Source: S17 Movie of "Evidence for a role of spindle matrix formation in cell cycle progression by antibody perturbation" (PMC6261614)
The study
The authors use live confocal imaging of syncytial Drosophila embryos, in which many nuclei share one cytoplasm, to ask how cell cycle proteins and membranes relate to the spindle matrix, a non-microtubule protein assembly associated with the mitotic spindle.

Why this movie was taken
To follow endoplasmic reticulum (ER) membranes and microtubules together in a living embryo; no injection or drug is mentioned. Transgenic Pdi-GFP (green) marks the ER; Pdi is protein disulfide isomerase, an ER-lumenal protein. Tubulin-mCherry (red) reports tubulin, both free and in microtubules. Three panels show the same field: merge (left), green alone (middle), red alone (right). The printed clock runs from 00:00:00.000 to 00:07:06.030 over 143 frames, about 3 s apart. No scale bar is visible. Unsure: the caption gives 11 min 35 s, whereas 7 min 6 s is the length given for the preceding movie (Rtnl-GFP with Megator-mCherry); file order and the red pattern fit the Pdi/tubulin movie, so the stated lengths may be swapped.

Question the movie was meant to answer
How are ER membranes and microtubules arranged relative to each other over time?

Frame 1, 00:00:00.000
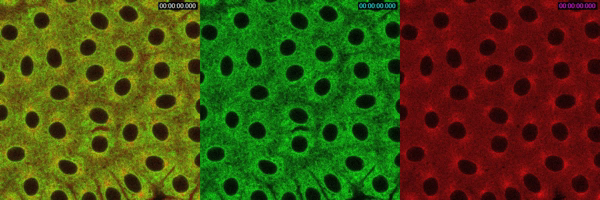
This is the cortex of a syncytial Drosophila embryo, where many nuclei share one cytoplasm and divide in near synchrony without full cell boundaries. Each nucleus is wrapped by a nuclear envelope continuous with the ER, whose lumen carries Pdi-GFP, and is flanked by centrosomes that nucleate microtubules, reported with free tubulin by Tubulin-mCherry. From other work, these cycles last roughly ten to twenty minutes, and the envelope opens only partly in mitosis, mainly near the poles, while ER membranes gather around the spindle. The movie asks how the ER and microtubules are arranged relative to each other as this happens.

The nuclei are now in late interphase or prophase. They exclude both Pdi and tubulin sharply, so their envelopes still act as barriers and no spindle has formed. Tubulin is mostly diffuse, with weak, fuzzy enrichments beside the nuclei; around several, including an oval one, these sit at opposite ends, suggesting that the centrosomes have already separated. The ER fills the cytoplasm between nuclei, slightly denser around some of them, without strong polar accumulation yet. Narrow ER-poor lines between a few nuclei are probably plasma membrane furrows, although no membrane marker confirms this.

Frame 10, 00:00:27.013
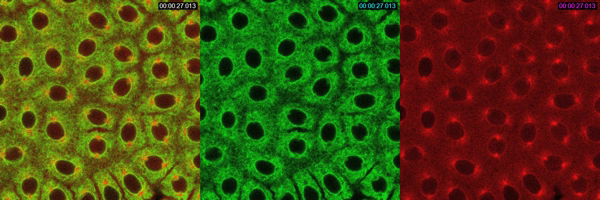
The nuclei are entering mitosis: their envelopes are losing the barrier to tubulin while the ER membranes stay in place. Tubulin-mCherry climbs inside the nuclei from the first seconds, slowly at first, from about a third of the cytoplasmic level to about 0.7 in the typical nucleus and nearly 0.9 in the most advanced, which lie mostly toward one side of the field. Nuclei on the opposite side remain darker, consistent with a mitotic wave. Pdi stays outside, as expected for a protein confined to the ER lumen, and still outlines each nucleus. Soluble tubulin is therefore probably entering through disassembling nuclear pores or local polar openings.

The paired tubulin patches condense into bright foci at opposite nuclear ends, confirming that the centrosomes have separated and suggesting stronger microtubule nucleation. Several nuclei become notched beside these foci, perhaps because astral microtubules press on a softening envelope. Meanwhile the ER gathers gradually around each nucleus, leaving widening ER-poor lanes between neighbours; a small extra jump at 24 s, when most nuclear outlines shrink together, is probably a slight change of optical plane. These lanes need not all be furrows, as I suggested earlier. No spindle has clearly formed.

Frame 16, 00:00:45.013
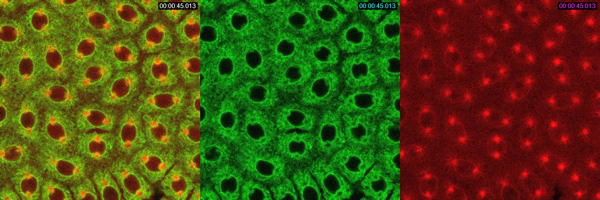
The nuclei finish losing their barrier to tubulin, and the wave of mitotic entry crosses the field. Nuclei that were still dark at 27 s go on filling with Tubulin-mCherry gradually: each takes roughly 20 to 30 s to go from half to nine tenths of the cytoplasmic level, as expected for diffusion through a barrier that fails progressively rather than an envelope that bursts. By 45 s nearly all match the cytoplasm to within a tenth, while the latest still lag at about 0.8. Pdi remains sharply excluded, so the surrounding ER has not collapsed inward. This selective entry fits loss of pore selectivity or small polar openings, which these images cannot resolve.

The centrosomes meanwhile become compact, brighter asters, probably because mitotic kinases boost their microtubule nucleation. Thin tubulin arcs still run around many nuclei between the poles, probably microtubules lying along a persisting envelope. At many poles the notches deepen, and Pdi-containing membrane extends into them, supporting inward deformation by the asters over simple membrane loss. The ER also forms a crisper perinuclear rim. Nuclear tubulin is still mostly diffuse, so spindle assembly inside is not yet evident.

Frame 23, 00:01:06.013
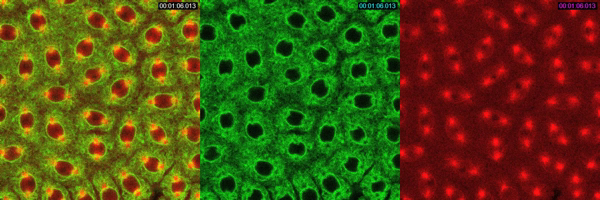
The nuclei are starting to build spindles inside their ER envelopes, moving into prometaphase. Tubulin-mCherry keeps rising until most nuclear interiors exceed the surrounding cytoplasm, typically by a little over a tenth. Passive entry alone should only level the two, so tubulin is probably being retained by binding or polymerising there. Binding can suffice: in a colchicine-treated embryo of the same study, tubulin still rises to about 1.6 times the cytoplasmic level with no spindle, matching earlier work in which unpolymerised tubulin accumulates with the spindle matrix protein Chromator (PMC4114980). In another, an inert 70 kDa dextran only levels, so extra free volume inside is unlikely to explain much.

The compact asters broaden into wedges aimed at the nuclear centre, and their brightest points move nearly a tenth closer together in most nuclei. This fits centrosomal microtubules growing inward toward the chromosomes, though the centrosomes may also be pressing in further. From about 51 to 60 s, small tubulin-poor spots stand out in many nuclei, probably condensed chromosomes excluding tubulin; without a DNA marker, a nucleolar remnant remains possible.

Pdi is still excluded and keeps a continuous-looking rim, with ER gathered at the indented poles around the asters. The perinuclear tubulin arcs blend into the brightening interior, and no complete bipolar spindle is visible yet.

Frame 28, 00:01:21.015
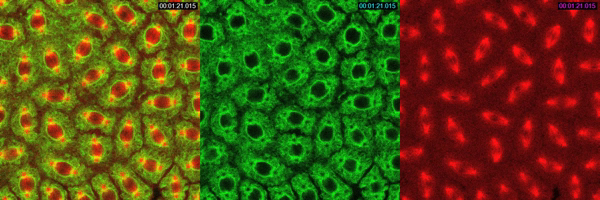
The nuclei complete bipolar spindles inside their ER envelopes, as expected in prometaphase. The two tubulin wedges lengthen toward each other and, by about 75 to 81 s, join in most nuclei into a tapered, fibrous body. Microtubules from both poles are therefore probably meeting and bundling around the chromosomes, and the persistent tubulin-poor centre in some spindles fits chromosomes not yet aligned into a plate.

The ER is now seen as separate territories, one drawn in around each spindle, with sharp ER-poor lanes between neighbours. This pattern appears abruptly: between 72 and 75 s nearly every Pdi-free cross-section shrinks by about a fifth, in early and late nuclei alike, and the ER-poor area between nuclei more than doubles, with further change until 81 s. Something so sudden and uniform is more likely a shift in depth, of the embryo or the optical plane, than remodelling at that speed, so how much the ER truly gathers here cannot be judged. Diffuse tubulin remains in many lanes, so these are mostly cytoplasm cleared of ER rather than furrows alone. Small Pdi-poor holes ringed by ER lie at several poles, probably where centrosomes sit. The Pdi rim still looks largely continuous; the smaller, slightly less dark interiors fit a section nearer the edge of each nucleus better than membrane edging inward.

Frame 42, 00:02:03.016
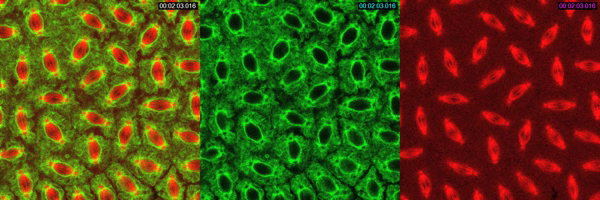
The spindles mature and settle toward a metaphase-like steady state. The last separate tubulin wedges join by about 96 s, and from about 105 s length and pole spacing hardly change, suggesting that outward and inward forces balance. Tubulin-mCherry resolves into lengthwise bundles, probably including kinetochore fibres, around narrow tubulin-poor central gaps. Chromosomes probably occupy some of these, but without a DNA marker alignment cannot be confirmed.

The ER envelope reshapes with the spindle: the Pdi-free spaces change from rounded or notched to smooth ovals along the spindle axis, bounded by a thin, crisp rim with dense ER at the poles. The growing spindle is probably stretching a compliant membrane that still keeps ER out. Several interiors widen and darken a little, which argues against lasting membrane invasion. Between neighbours, the ER-poor lanes persist with almost unchanged total area, so the separate ER territories are held while the spindles mature. No anaphase separation is visible.

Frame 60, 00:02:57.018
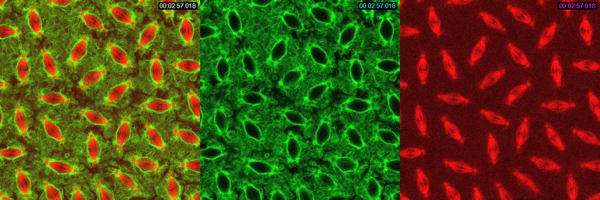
The spindles hold in a metaphase-like state for this whole interval. They lengthen by only about 5% over 54 s, orientation barely changes and no tubulin body splits, so the forces stay nearly balanced. From other work, microtubules in such spindles keep turning over and fluxing poleward, so this steadiness probably hides rapid exchange. Tubulin-poor gaps persist at many spindle centres, consistent with chromosomes held near the equator until the checkpoint is satisfied, though without a DNA marker this stays a guess.

The ER changes slowly. Its envelopes go from smooth ovals toward narrower, more pointed outlines that follow the spindle taper, with Pdi concentrated at the poles, often around small Pdi-poor holes. The membrane is probably settling onto the spindle, and it still excludes bulk ER. Farther out, the ER shows fine strands, and many lanes lose their straight outlines and become irregular patches. The total ER-poor area stays the same, however, so the ER is changing texture rather than flowing back into the space between territories.

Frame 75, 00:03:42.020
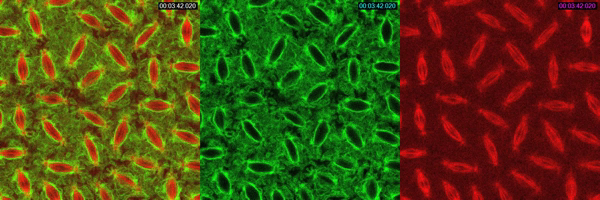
The spindles leave the metaphase-like hold and probably begin anaphase. Until about 207 s they barely change; then, within 15 s, Tubulin-mCherry dims along essentially every spindle body, the dense half-spindles thin into separate lengthwise fibres, and several spindles lengthen. Some spindles stay more compact than others, but all dim within about 15 s of each other, while cytoplasmic tubulin rises slightly, so the loss is depolymerisation returning tubulin to the cytoplasm rather than bleaching. A likely cause is APC/C-driven loss of cohesin and cyclin B: kinetochore fibres shorten as chromatids move poleward, while interpolar microtubules remain and start sliding apart. The central gaps open into long slits between fibres, but chromatid separation cannot be seen without a DNA marker. Fine microtubules also splay from many poles, suggesting that the asters are growing.

The ER envelope follows: Pdi-free spaces become longer and often narrower around the most advanced spindles, yet the rim still looks largely continuous and keeps bulk ER out. The membrane is therefore remodelled with the elongating spindle rather than dispersed, while the surrounding ER meshwork changes little.

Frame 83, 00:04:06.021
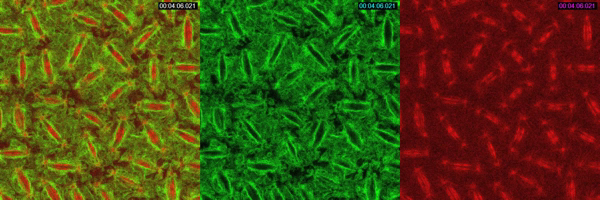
The spindles move deeper into anaphase and become central spindles. Over the first 9 to 12 s their fibres thin further; from about 234 s many tubulin bodies become blunt-ended, and by 243 s many consist of a short central bundle separated by tubulin-poor gaps from a small aster at each pole. Kinetochore fibres have probably shortened as chromatids approached the poles, while overlapping interpolar microtubules are retained in the midzone, perhaps by crosslinkers such as the PRC1 homologue Feo. The gaps fit chromatid masses excluding tubulin, though there is no DNA marker. Pole spacing grows only modestly in most, so this is mainly internal reorganisation. A few lagging spindles remain continuous.

The ER envelope narrows with its contents: Pdi-free ovals become straight-sided slits between nearly parallel membranes, but bulk ER stays out. Their ends look less sharply closed, perhaps from polar opening or membrane leaving focus. The surrounding ER also becomes more strand-like, changing more than during anaphase onset.

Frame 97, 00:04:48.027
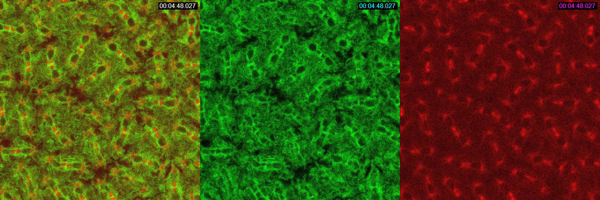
The nuclei pass through telophase: each shared ER envelope is partitioned, and daughter nuclei take shape at its two ends. By about 261 s the central spindles have shortened into compact, bright tubulin bundles, probably as overlapping microtubules are crosslinked and compacted. From about 267 s the parallel ER membranes become beaded and pinch inward, and Pdi-containing membrane then crosses many of the former slits. By 288 s many have a rounded, Pdi-free compartment at each end and a narrower stretch between, where the midzone tubulin persists. The old spindle envelope therefore probably supplies membrane to the daughters, although ER recruited from nearby may contribute.

The end compartments swell and round up in the last 15 s or so, and several exclude tubulin while astral microtubules curve around them. This fits decondensing chromatin inside a resealing envelope, but neither DNA nor pore function is reported. Some spindles lag, still showing parallel membranes.

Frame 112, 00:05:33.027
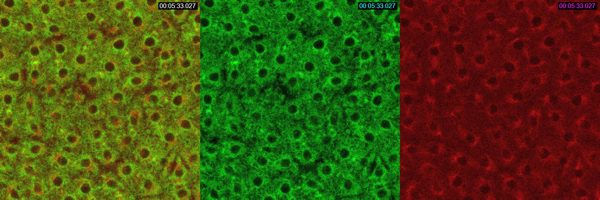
The daughter nuclei finish forming and return to an interphase-like state, leaving roughly twice as many nuclei in the shared cytoplasm. The Pdi-free end compartments become separate, round, enlarging nuclei, while most lagging spindles lose their parallel membranes by about 303 to 312 s. Tubulin-mCherry becomes clearly excluded from more of them, so the barrier to tubulin is probably re-established as the envelopes reseal and pores reassemble. Nuclear import and chromatin decondensation would explain the growth, though neither is reported here.

The midzone bundles fade steadily through the interval; between some sisters they sink close to the cytoplasmic level by about 330 s, while between others a weak bundle remains at 333 s. Faint arcs and fuzzy patches persist beside nuclei. This fits central spindle disassembly and weaker centrosomal nucleation as mitotic kinase activity falls. Between some sister nuclei a compact, Pdi-rich spot or short strand overlaps the fading bundle. From other work, ER collects at the central spindle and midbody in this embryo (PMC4331435); here it may be a remnant of the old spindle envelope. Elsewhere the strand-like ER relaxes into a finer, more even meshwork, so its spindle-centred organisation largely dissolves with the spindles.

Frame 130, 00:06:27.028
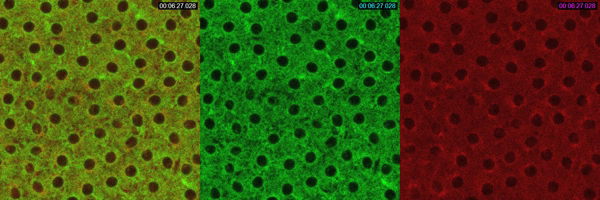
The daughter nuclei grow and settle into early interphase. Those that were small or irregular at 333 s enlarge and become rounder, and typical cross-sections grow throughout the interval. Part of this is a jump at about 354 s, when nearly all outlines widen and darken at once, probably a shift in depth; but growth continues on both sides of it, with areas still rising by about half between 357 and 387 s. Tubulin-mCherry and Pdi are now both sharply excluded from most of them. This supports resealed envelopes with a restored barrier to tubulin. Nuclear import and chromatin decondensation probably drive the swelling, with the ER supplying membrane, though neither import nor DNA is reported. A few nuclei stay small and dim, perhaps because they lag or lie partly out of the focal plane.

The last midzone bundles sink into the cytoplasmic background by about 360 s, while at least one sister pair keeps a compact Pdi-rich spot for some 20 s longer, so this membrane outlasts the microtubules there. The tubulin patches and arcs beside nuclei fade, leaving faint perinuclear enrichments, as expected when centrosomes nucleate fewer microtubules after mitosis. The ER fills most remaining Pdi-poor patches and evens out around thin nuclear rims. A few ER-poor slits shrink but persist between nuclei, possibly remnants of late spindles.

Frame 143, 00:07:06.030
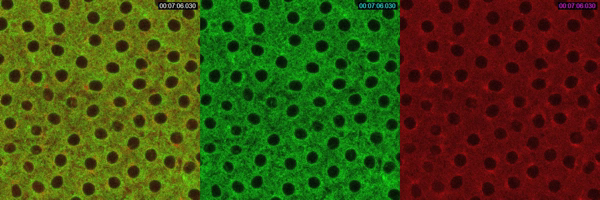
The daughter nuclei keep growing in early interphase, and the slower ones catch up. Every nucleus enlarges over these 39 s, the typical cross-section by more than a quarter, and several that were small or slightly angular become rounder, consistent with continuing import and chromatin decondensation. The rate is lower than soon after the nuclei formed, so swelling is slowing but not finished. Pdi and tubulin stay excluded, tubulin a little more sharply than before, so the restored barrier holds. A few nuclei remain dim and small, still explicable by lag or depth.

The ER keeps evening out: bright strands and Pdi-poor patches between nuclei fade, and the slits between one late pair narrow but do not quite disappear, supporting their reading as spindle remnants. Faint tubulin patches persist beside many nuclei, probably low-level centrosomal nucleation; no new paired asters are evident.

Across the cycle, ER and microtubule patterns tighten and relax broadly together, with the membrane surrounding the spindle until telophase partitioning. This is consistent with coupling but does not show which drives the other.

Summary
Nuclei sharing one cytoplasm divide here in near synchrony, each building its spindle inside an ER envelope. At 0 s, nuclei excluded both Pdi and tubulin. Over the next 45 s, tubulin entered gradually in a wave across the field while Pdi stayed out, and separated centrosomes became bright asters denting the envelope. By 66 s, nuclear tubulin exceeded the cytoplasmic level; by about 75–96 s, polar wedges joined into bipolar spindles within separate ER territories. From about 105 to 207 s spindles lengthened only by about 8%, a metaphase-like balance of forces. All spindle bodies then dimmed within about 15 s of each other, probably at anaphase onset, leaving central bundles by 243 s. From about 261–267 s, the ER envelopes pinched inward, and by 288 s daughter compartments had formed at their ends. Midzone bundles faded at different times, the last by about 360 s. Daughters excluded tubulin again and were still growing in early interphase at 426 s, while the ER evened out. Chromosome behaviour is inferred, because DNA was unlabelled.

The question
The movie answers clearly at the level of overall arrangement, but only partly for fine structure and mechanism. In interphase, ER fills the cytoplasm and tubulin is mostly diffuse (0 and 426 s). During spindle assembly, tubulin occupies the Pdi-free nuclear space, with ER rimming it and gathered at the poles (66 s). At metaphase, ER forms a close-fitting, tapered shell around each spindle (177 s). In telophase, Pdi membrane partitions that space, with midzone tubulin between the daughter compartments (288 s). The two patterns therefore change together but remain largely complementary. One optical plane, which appears to shift at about 75 and 354 s, cannot establish whether the shell is closed, and without perturbation the movie cannot show which structure drives the other.

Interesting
1. Nuclear tubulin rises above the cytoplasmic level by 66 s, before spindles are complete, while Pdi remains excluded. In colchicine-treated embryos of the same study tubulin still reaches about 1.6 times the cytoplasm, whereas 70 kDa dextran only levels, so binding rather than free volume or polymerisation can retain it. Earlier work suggests that spindle matrix proteins such as Chromator bind free tubulin (PMC4114980). I am fairly confident of retention, less of the binder. FRAP of nuclear tubulin in colchicine, with and without Chromator, would test it.

2. Separate ER territories persist while spindles hold: the ER-poor area between them barely changes from 81 to 207 s. Their abrupt sharpening between 72 and 75 s is field-wide and probably a change of depth, so the true speed of gathering is unknown, although milder gathering was gradual before 45 s. In one colchicine-treated Pdi-GFP embryo, no such territories form in the minute or so after dextran enters the nuclei, which suggests a need for microtubules but rests on one embryo. Fast image stacks, with and without dynein inhibition, would separate depth from remodelling.

3. Compact Pdi-rich spots lie between some sisters on the fading midzone, and in at least one pair the spot outlasts the tubulin, to about 380 s. They may be leftover spindle envelope or midbody ER, which is known in this embryo (PMC4331435). I am moderately sure, since focus could contribute. Photoconverting envelope ER at metaphase would trace its fate.

